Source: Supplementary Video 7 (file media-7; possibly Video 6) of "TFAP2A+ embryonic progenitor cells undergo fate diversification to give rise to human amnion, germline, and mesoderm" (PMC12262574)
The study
The authors differentiate human pluripotent stem cells in 2D by plating single cells at low density in E8 medium and adding 4% Geltrex (basement membrane extract) to the medium as an overlay, without added BMP4. They study how early embryonic cell types arise.

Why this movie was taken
To follow cells with a TFAP2A reporter live. The cells are UCLA2 human embryonic stem cells carrying TFAP2A-P2A-TdTomato; red-orange signal reports TFAP2A expression. Single panel, fluorescence only, no phase contrast. Spinning-disk confocal, 10x objective, merged z-stack, one frame every 20 min. The printed clock (h:min:s, apparently time after overlay) runs from 21:00 to 67:20. No scale bar is visible. After filming, wells were fixed, stained for the amnion marker ISL1 and re-imaged at the same positions; that staining is not in the movie.

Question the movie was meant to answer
Which cells express the TFAP2A reporter, when, and how do they and their signal change over time?

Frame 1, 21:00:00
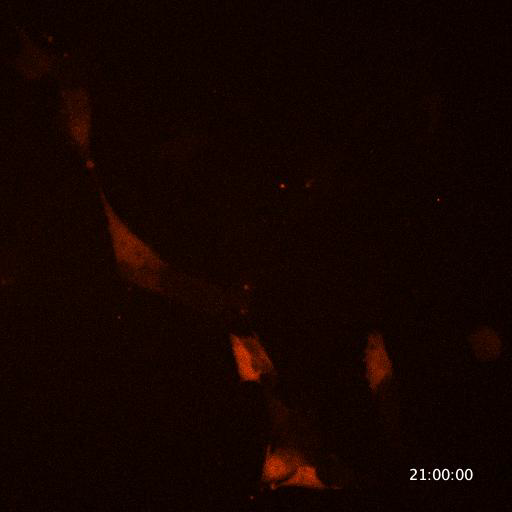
Human pluripotent stem cells, plated singly in E8 and overlaid with basement membrane extract, are choosing between staying pluripotent and entering early lineages. TFAP2A is a transcription factor which, in BMP-treated human stem-cell cysts, appears by about 12 h, before the amnion marker ISL1 [PMC11272160], and it also marks progenitors that can yield primordial germ cell-like cells [PMC10203729]. No BMP4 is added here, so any inducing signal must come from the cells, the medium or the matrix. Because P2A separates TdTomato from TFAP2A during translation, the reporter fills the cell rather than tracking the factor's location. TdTomato must also mature and is long-lived, so it lags activation and may outlast it. The movie asks which cells switch on, when, and what they then do.

By 21 h a few cells have already activated the locus, but to different degrees: the brightest sit in small groups beside much dimmer cells, and some faint ones barely exceed background. Induction is therefore uneven, either because cells started at different times or because they express at different rates. The bright cells are not independent: faint cells and a long, thin process already link most of them along a Y-shaped track, with one bright cell standing apart. Truly negative cells are invisible here, so the fraction induced is unknown; the transmitted-light companion movie of this field shows many cells in the same track with little or no reporter.

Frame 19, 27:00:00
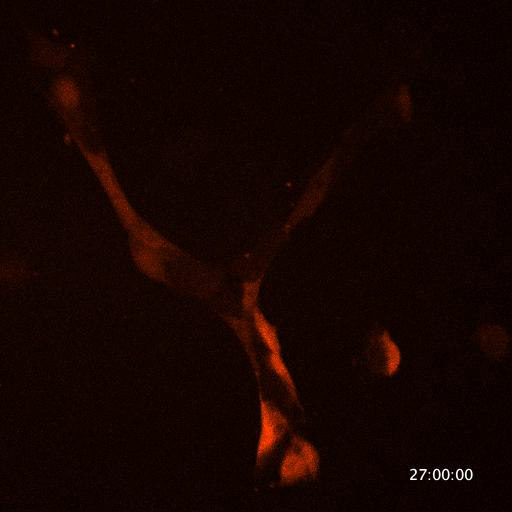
The cells close the remaining gaps in their branched, multicellular cord, while reporter rises in cells that were barely detectable. The faint spindle-shaped cell of the upper-right arm stretches toward the others, and the Y is continuous by 27 h. All cells look brighter at 23:20 than at 23:00, so that step is probably optical, but the upper-right arm then gains about 1.7-fold by 27 h while the upper-left arm gains under 10%. This supports staggered activation, although TdTomato maturation means its locus probably switched on earlier. The thin bridge between the first two linked cells thickens and aligns, as expected if cells pull on one another and on the overlaid matrix. Such traction builds cords from other cell types in basement membrane gels, but force is not measured here.

In the lower arm, a bright cell rounds up at 24:20 and is replaced by two slender bodies in line at 24:40, so a strongly positive cell probably divides. The isolated cell contracts and blebs near 22 h, then survives as a bright crescent against a much dimmer rounded region, which the transmitted-light companion shows to be a neighbour with little reporter rather than a lumen.

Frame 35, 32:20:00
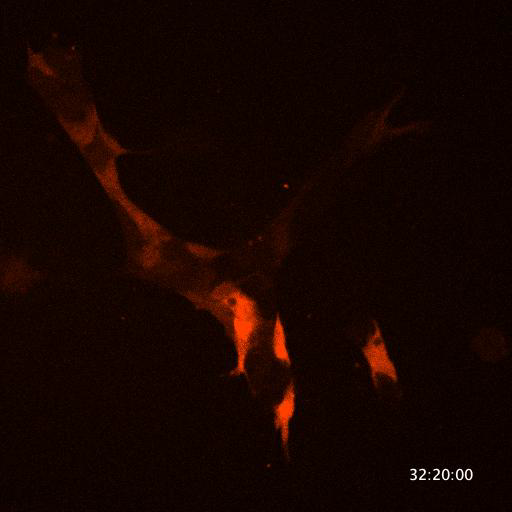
TFAP2A-positive cells divide here while the cord is remodelled. The isolated bright cell becomes a compact oval at 31:20, pinches into two equal, touching bodies at 31:40 and respreads as one outline by 32:20, the clearest division so far; the transmitted-light companion shows it wedged between neighbours with little reporter at either end. On the upper-left arm near the junction, two small rounded cells lie side by side at 29:40 and flatten into the cord by 30:40, probably after another division. Farther up that arm, a cell rounded at 29:40 gives way to two bodies at 30:00, perhaps a third.

The strongly positive cells also move around dimmer neighbours. In the lower arm, thin bright cells line darker bodies, and one curls around a rounded dim body at 30:40. By 31:20 the end cell is a compact oval, and an hour later it is a spindle with a trailing process. This could be contraction and respreading or mitotic rounding, but I cannot confirm daughters. Dim cells bridge the apparent gaps.

Both upper arms send out thin processes by 32:20, as expected of cells probing the matrix. Strong and weak reporter cells remain side by side, so a shared environment has not equalised TFAP2A expression.

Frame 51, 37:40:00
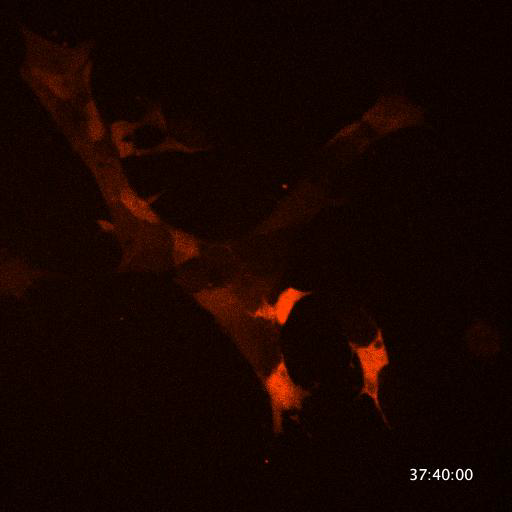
The cord is branching and broadening as its cells migrate, while lower-level TFAP2A expression becomes clearer along the upper arms. The upper-right tip, two fine processes at 32:20, spreads into a broad front and gains reporter, suggesting continuing activation. On the upper-left arm, a cell follows its existing thin process outward from about 35 h, and by 37:40 its extensions wrap a dark area, either a reporter-negative neighbour or bare matrix.

In the lower arm, the large bright body resolves into two by 33:20, either by division or by separation of overlapping cells. One remains as a small tapered cell at 34:00 and is only a sliver by 35:00. TdTomato is too stable for shutting off the gene to explain this, so the cell probably flattened, slid beneath others or was lost. The arm's edge becomes smoothly concave between two bright anchoring cells, consistent with tension.

The isolated cells, now probably two sisters within one outline, extend processes at both ends without rejoining the cord. Dim bodies notch both ends, which the transmitted-light companion shows to be separate neighbours with little reporter.

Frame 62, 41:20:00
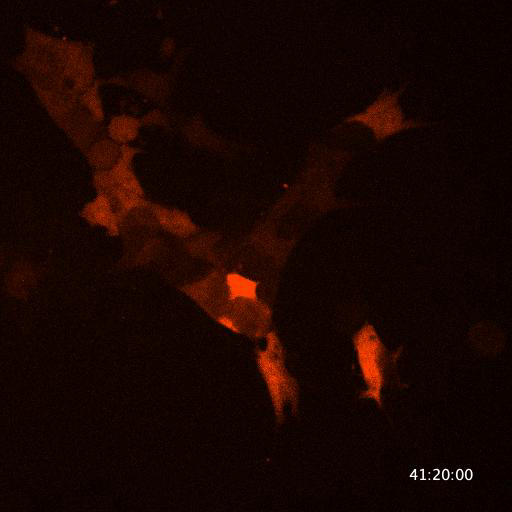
The cord is broadening and gaining reporter around a few very bright cells, and TFAP2A-positive cells keep changing neighbours within it. The area of visible reporter grows by about a quarter, and the middle of the upper-left arm brightens about 1.5-fold, consistent with continuing expression and added cells. The upper-right tip roughly doubles in brightness, but it has contracted, which could concentrate existing protein.

The brightest lower-arm cell draws off the concave edge, trails a thin process toward the end cell at 39:00, then shortens and moves inward, reaching the junction side of a rounded dim cell by 41:20. The end cell elongates as its link to the arm narrows beside a small gap, which suggests pulling, though a gap this small may be temporary. A bright sliver is clear on the opposite edge by 40:40. That is too fast for new TdTomato, so an existing cell or process has probably slid into view, and the cell I listed as possibly lost may have survived.

In the upper-left arm, the cell wrapping the dark area rounds up by 41:20 beside a dimmer round cell. Both may be entering mitosis, but no daughters are visible, and their unequal reporter argues against their being sisters.

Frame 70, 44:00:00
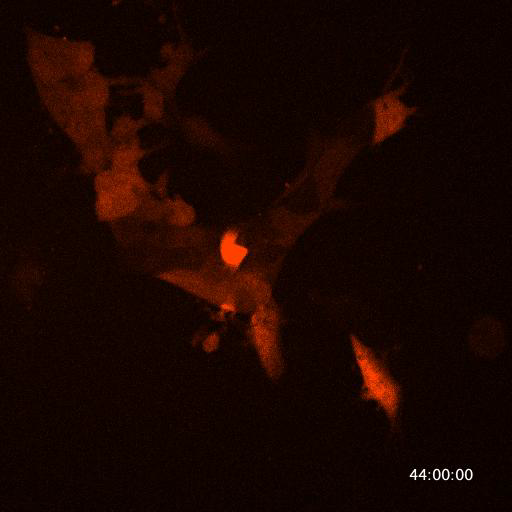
The TFAP2A-positive cord keeps gaining cells by division while its cells rearrange. In the upper-left arm, the brighter rounded cell is a sphere at 42:00, an oval at 42:20 and two small bodies at 42:40, which supports mitosis. Farther down that arm, a pointed edge cell rounds at 43:00 and appears as two lobes by 43:40, probably another division. TFAP2A expression has therefore not stopped proliferation. Thin processes now cross the dark area beside the tip to a clearer, low-expressing cell, favouring open matrix over a reporter-negative neighbour.

The brightest cell moves farther into the junction, rounds, extends a brief process and ends notched, probably pressed around a dim neighbour. The end cell closes its gap with the arm by 41:40, so contact there was lost only briefly. By 43:40, lobes protrude from the edge that carried the sliver, and by 44:00 they are fragments beside a bright remnant. This suggests a dying or extruded cell, possibly the sliver seen earlier, although blebbing protrusions are not excluded.

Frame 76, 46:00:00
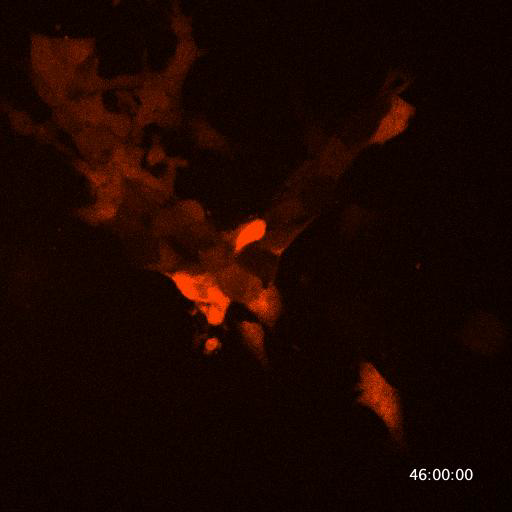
The cord keeps adding TFAP2A-positive cells by division, and the lower arm now gives a clear case. Its end cell shortens from 44:40, becomes a smooth sphere at 45:20, and is replaced by two bodies at 45:40; by 46:00 one remains against the arm while the other respreads into a taper. The brief brightening fits rounding, which stacks existing TdTomato into a thicker body, rather than a burst of expression.

Along the edge with the fragments, a strong signal appears at the outer corner at 44:20 and extends inward to meet the bright remnant. This is too fast for new TdTomato, so a high-expressing cell probably slid into view or thickened. The remnant itself enlarges and spreads, so it is probably part of a living cell; only the detached fragments still suggest death.

The brightest junction cell elongates toward the upper-right arm, beside an opening or low-expressing neighbour. The upper-left cells spread into a lacy sheet and send a process outward. Their modest dimming comes while the area they cover grows, so it may reflect thinning rather than TFAP2A shutdown.

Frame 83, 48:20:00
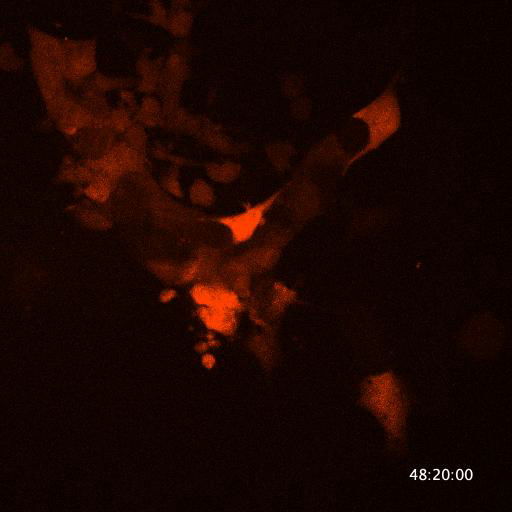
The brightest TFAP2A-positive cell divides at the junction, so even the highest reporter level here is compatible with proliferation. It rounds from 46:20, is a sphere at 46:40 and becomes two similarly bright daughters at 47:00. Each probably inherited about half of the stable TdTomato, so shared brightness need not mean fresh expression. The daughters respread against each other, and by 48:00 they look like one three-pointed body stretched along the concave edge between the upper arms, probably through overlap. That edge smooths into an arc, consistent with tension. Several weakly positive, rounded cells separate from it and occupy the gap between the arms.

The bright mass on the opposite edge sheds a body at 46:20, retracts from its outer corner and becomes lumpy as fragments accumulate. This weakens my "living cell" reading and favours at least one cell dying. The upper-right tip cell curves around a dark, rounded area, which the transmitted-light companion shows to be a rounded neighbour with little reporter. The isolated outline loses its spindle shape and dims without moving away; flattening or a change of depth is likelier than loss of stable TdTomato this fast.

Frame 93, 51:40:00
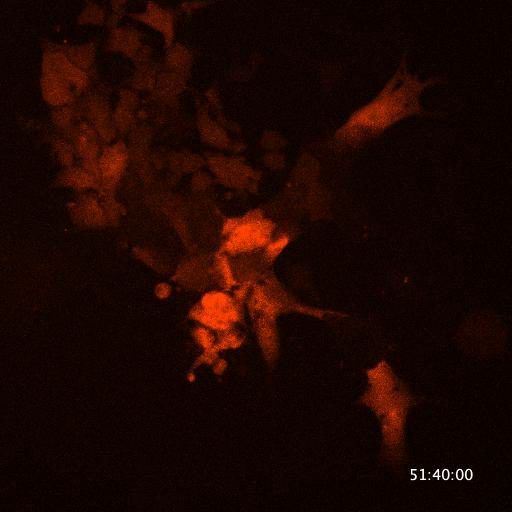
The cord's brightest TFAP2A-positive daughters leave the concave edge and push between dimmer cells into the junction. They separate into two bodies by 49:00; one becomes a compact oval, then by 50:00 a crescent reaching the opposite edge. This supports two overlapping cells at 48:20 and shows that they remain motile after dividing.

In the isolated group, which already divided at 31:40, a cell probably divides again: the outline thickens at 50:20, a sphere and a second bright body lie end to end at 50:40, then both dim and respread into one outline by 51:40. Contraction of one existing sister is possible, but separation from the cord has not stopped proliferation. A lower-arm cell extends a long process toward this group. It looks as if it ends in empty matrix, but the transmitted-light companion shows it contacting a rounded neighbour with little reporter that lies between them, so the process links cells rather than merely exploring.

The fragmenting mass condenses into a lumpy ball with a growing cluster of pieces, strengthening the case for death, probably apoptosis. Beside it, a bright body appears at 49:00 and fades after 50:00, probably a cell contracting and respreading. The upper-left sheet resolves into many closely packed, moderately positive cells, while the upper-right tip elongates and sends several processes outward.

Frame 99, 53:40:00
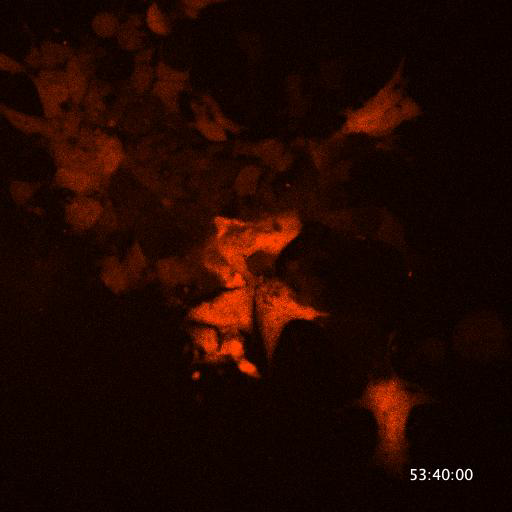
The strongly TFAP2A-positive cells are spreading against their neighbours while weaker cells fill in around them. The brightest junction pair flattens: the thin sliver becomes a tapered cell with a dark, vacuole-like spot by 52:00, and its partner stretches along the concave edge. By 53:40 they form a C around a dim neighbour. Their reporter difference persists despite this contact.

The lumpy ball flattens from about 52:20 into an angular body with a straight border against the lower-arm cell. Such respreading argues against my apoptosis reading for the main mass, though the small pieces below may still be debris. The lower-arm cell meanwhile shortens its process and brightens, probably through contraction, with continued expression possible.

Weakly positive cells close the gap between the upper arms, and others extend outward from the upper-left sheet, so low-expressing cells also migrate. The isolated cells settle into one T-shaped outline whose members cannot be told apart.

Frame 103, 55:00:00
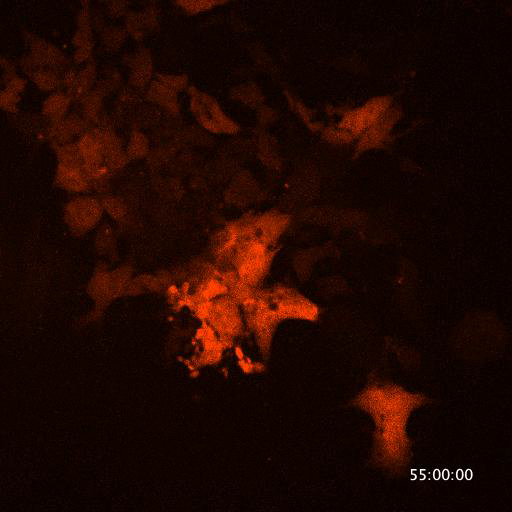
The strongly TFAP2A-positive cells are packing into one continuous cluster at the junction, while its outer margin breaks up. The upper cell of the C rounds by 54:20, then lengthens inward past the dim neighbour to meet the lower-arm cells by 55:00. The dark cleft against the angular mass closes at the same time, probably as cells spread over or against each other; overlap in the merged stack could exaggerate the joining.

Small blebs multiply around the angular mass from 54:20. A bright sphere at its outer corner at 54:40 gives way to several lobes by 55:00. This revives apoptosis for at least part of that mass, so respreading alone was weak evidence against it; vigorous blebbing of living cells remains possible.

The upper-right tip cell loses its outward spike as processes extend back toward the gap between the arms, suggesting repolarisation. A weakly positive cell beside the junction flattens and sends out a process. The isolated cells remain in one T-shaped outline.

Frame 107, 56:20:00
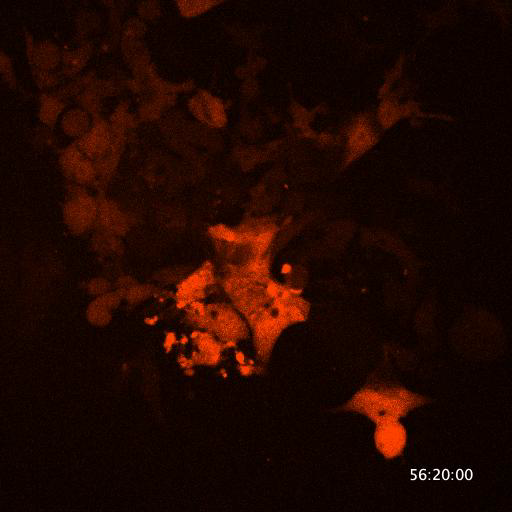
The TFAP2A-positive cluster is separating into individual cells rather than consolidating. The cleft between the angular mass and the lower-arm cell reopens by 55:20, so "one continuous cluster" was mostly temporary contact or overlap. The upper cell opens around a dim neighbour at 55:40, then meets the lower-arm cell again by 56:20. Bright pieces detach from the angular mass and stay outside the cord while its remainder compacts inward, strengthening the case for apoptosis of one cell among living ones.

The upper-right tip resolves into two bodies by 56:00 without visible rounding, which favours overlapping cells sliding apart. Its opposing processes probably belonged to different cells, weakening my repolarisation reading.

The isolated T again shows that it holds at least two cells: its stem becomes a bright sphere by 56:20 while its crossbar stays spread. This may be mitotic rounding, perhaps of the sister that did not round at 50:40, or this cell may simply be contracting or detaching.

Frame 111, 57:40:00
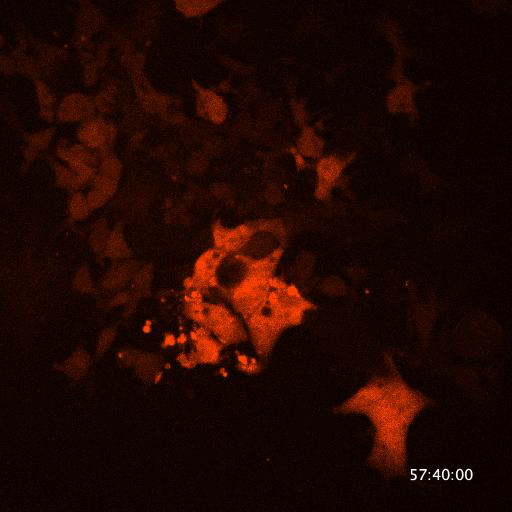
The strongly TFAP2A-positive junction cells are closing around weaker neighbours, while cells at the margins move apart. The upper cell stays arched over one dim body as cells below extend toward it. A second dim area grows from a small notch at 57:00, and by 57:40 both are sharply outlined ovals almost enclosed by strong reporter. Their faint signal suggests low-expressing cells wrapped or overlapped by high-expressing ones, although small lumens are possible.

The isolated sphere narrows and respreads into a broad stem by 57:40 without visible daughters, so contraction now explains it better than mitotic rounding. The two upper-right tip cells separate further: one migrates inward toward the junction beside a weaker cell, while the other stays out with a long process. Weakly positive cells spread below the upper-left sheet, and one that is round at 57:00 flattens beside the persistent fragments. It might clear such debris, but no uptake is visible.

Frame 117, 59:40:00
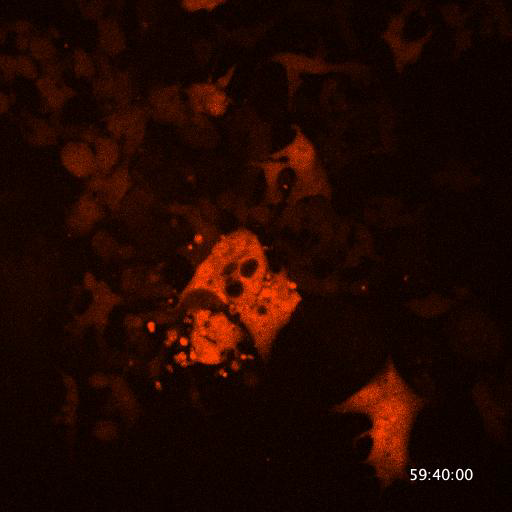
The brightest junction cell releases one weak neighbour and draws into a compact dome. At 58:00 the upper dim oval opens to the cord's outer side, leaving a low-expressing cell against the margin, which supports wrapping there. The holes seen from 58:40 are smaller, rounder and sharper-edged, and three are sharp by 59:20. These look more like fluid-filled vacuoles or small lumens, so wrapped neighbours no longer explain all the dark areas. One lies about where the lower oval was, so it may be that enclosed compartment shrinking.

From 58:40 a weakly positive cell wedges into the cleft above the fragmenting mass. By 59:40 it bows the dome's lower edge into an arc and trails a faint tail outward, suggesting that weak cells can push between strong ones. The fragmenting mass rounds up among its blebs, consistent with continuing apoptosis.

The tip cell that moved inward intermingles processes with its weaker neighbour at 58:20, then they part. The neighbour spreads thinly outward; the tip cell stays near the junction and encloses a dark oval. The other tip cell remains separate farther out throughout. Weakly positive cells pack as rounded bodies on the upper left, while the isolated outline merely broadens, still without visible daughters.

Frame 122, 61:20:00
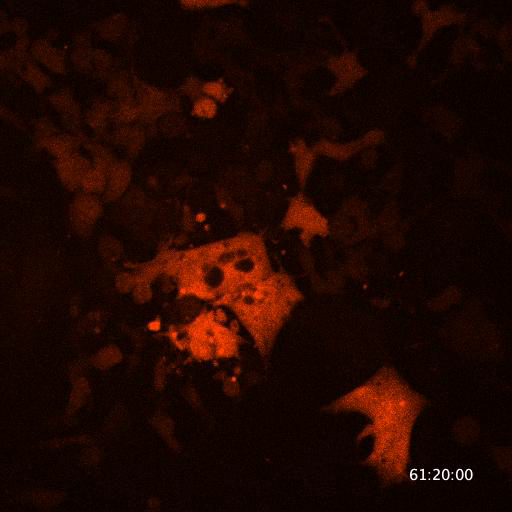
The TFAP2A-positive population is still dividing past 60 h. The upper-right cell near the junction loses its enclosed dark oval, rounds by 60:40 and becomes two touching bodies at 61:00. By 61:20 the brighter one has respread into an angular cell. Its partner is smaller and dimmer, so unequal division or differing depth is possible. Above the cord, a spiked cell becomes a sphere at 61:00 and two bodies at 61:20, probably another mitosis.

The bright junction cell withdraws the rim around its weak neighbour by 60:20, then spreads a broad, thinning front outward, ending in fine processes among weak cells. This reverses its compaction. The dark holes persist and travel with its body while one enlarges, favouring vacuoles over wrapped neighbours.

The fragmenting mass gathers lobes at 60:40, then becomes spiky with fewer large spheres around it. This weakens the apoptosis reading for the main body, which may be a living cell; the fragments may have dispersed or been taken up. The isolated cell or pair barely changes.

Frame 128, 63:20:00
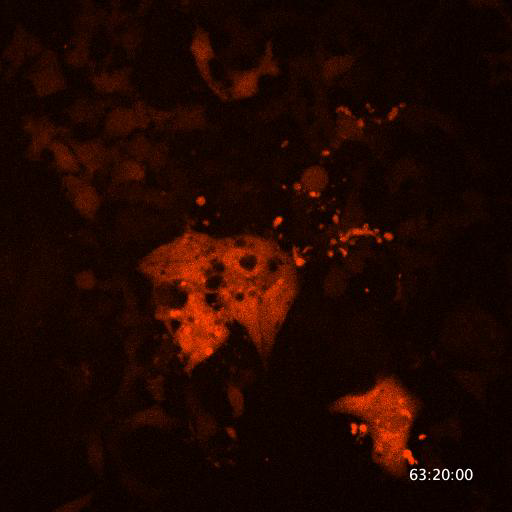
TFAP2A-positive cells are now dying within an otherwise living group. The angular cell near the junction and the cell just above it, possibly its sister from the recent division, both break into clusters of blebs by 61:40. The pieces then scatter and remain visible through 63:20. This abrupt fragmentation of whole cells strongly suggests apoptosis, perhaps after a faulty mitosis, though the cause is not shown. TFAP2A expression alone is unlikely to be the trigger, because equally bright cells survive.

The pair above the cord respreads into a long U with two bodies, supporting its division. The isolated outline sheds bright lobes, first at its notch at 62:00 and then along its opposite side, while its main body persists; one overlapping cell may be dying, or processes may be pinching off.

The junction cell withdraws its outward front, forms a smooth dome and gains more dark holes, probably vacuoles. Its edge also surrounds a dim body and meets the lumpy mass, which extends a taper, favouring a living cell there.

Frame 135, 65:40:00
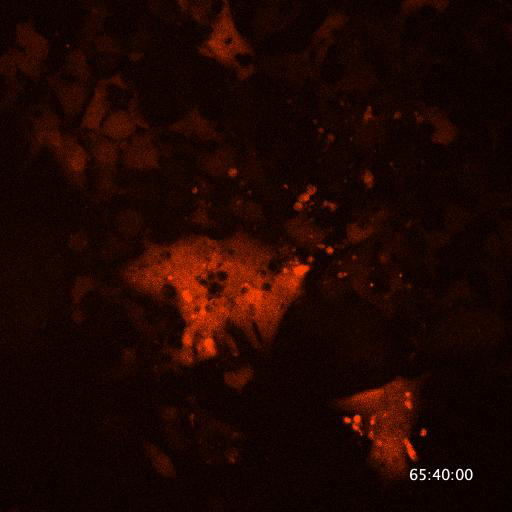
The strongly TFAP2A-positive junction cells come apart and rejoin as one sheet covering much the same area. A seam along the downward taper is clear by 64:00, and by 64:20 a separate cell lies there, so my single "junction cell" was at least two. At 64:20 two similarly bright spheres stand out along the lower edge. They arise some distance apart: one from the seam cell, recognisable by its pair of small holes, the other from the lumpy mass. Two cells rounding at once is therefore likelier than fresh daughters. Neither fragments or visibly divides: by 65:00 they have flattened, and by 65:40 the margin is continuous except for narrow slits between finger-like extensions. This argues against death here, and the rounding may be contraction.

The largest upper dark hole contains a bright inclusion at 63:40, consistent with a vacuole holding engulfed material or a fold of cytoplasm. The remaining holes are smaller and cluster centrally.

Fragments of the dead cells regroup beside weakly positive cells and become sparser, through dispersal or uptake. The pair above the cord contracts into one compact outline with two dark holes, while the isolated outline survives despite bright bodies on it, so its shedding was not whole-cell death.

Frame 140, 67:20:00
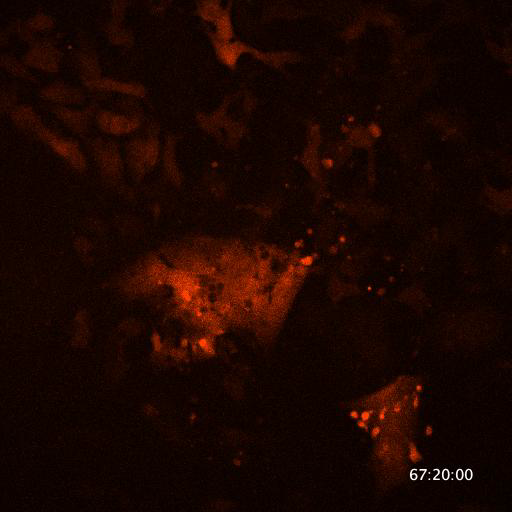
The strongly TFAP2A-positive junction cells settle into a continuous, probably thin sheet. The slits between their finger-like extensions close by about 66:40, the side facing the isolated outline pulls into a smooth, taut edge, and the central vacuoles become smaller and fainter. The sheet loses about a quarter of its summed signal in this interval without spreading wider, and the isolated outline loses about a third, while the weak upper-left cells dim only slightly. TdTomato is too stable for gene shutdown to act this fast, so thinning, a shift out of the imaged depth or bleaching is likelier. By 67:20 a gap separates the sheet from a fringe of bright bodies below, perhaps retraction remnants or debris.

Weakly positive cells on the upper left elongate and align side by side with clear borders, while the contracted pair above sends out a long process. Some fragments now travel with weak cells, notably two on an elongated cell at 67:00, which favours attachment or uptake over simple dispersal. The isolated outline's bright bodies also stay largely in place, suggesting they are attached or internalised.

Strong and weak expressers still coexist at the end, so reporter level has not converged; amnion identity needs the ISL1 stain.

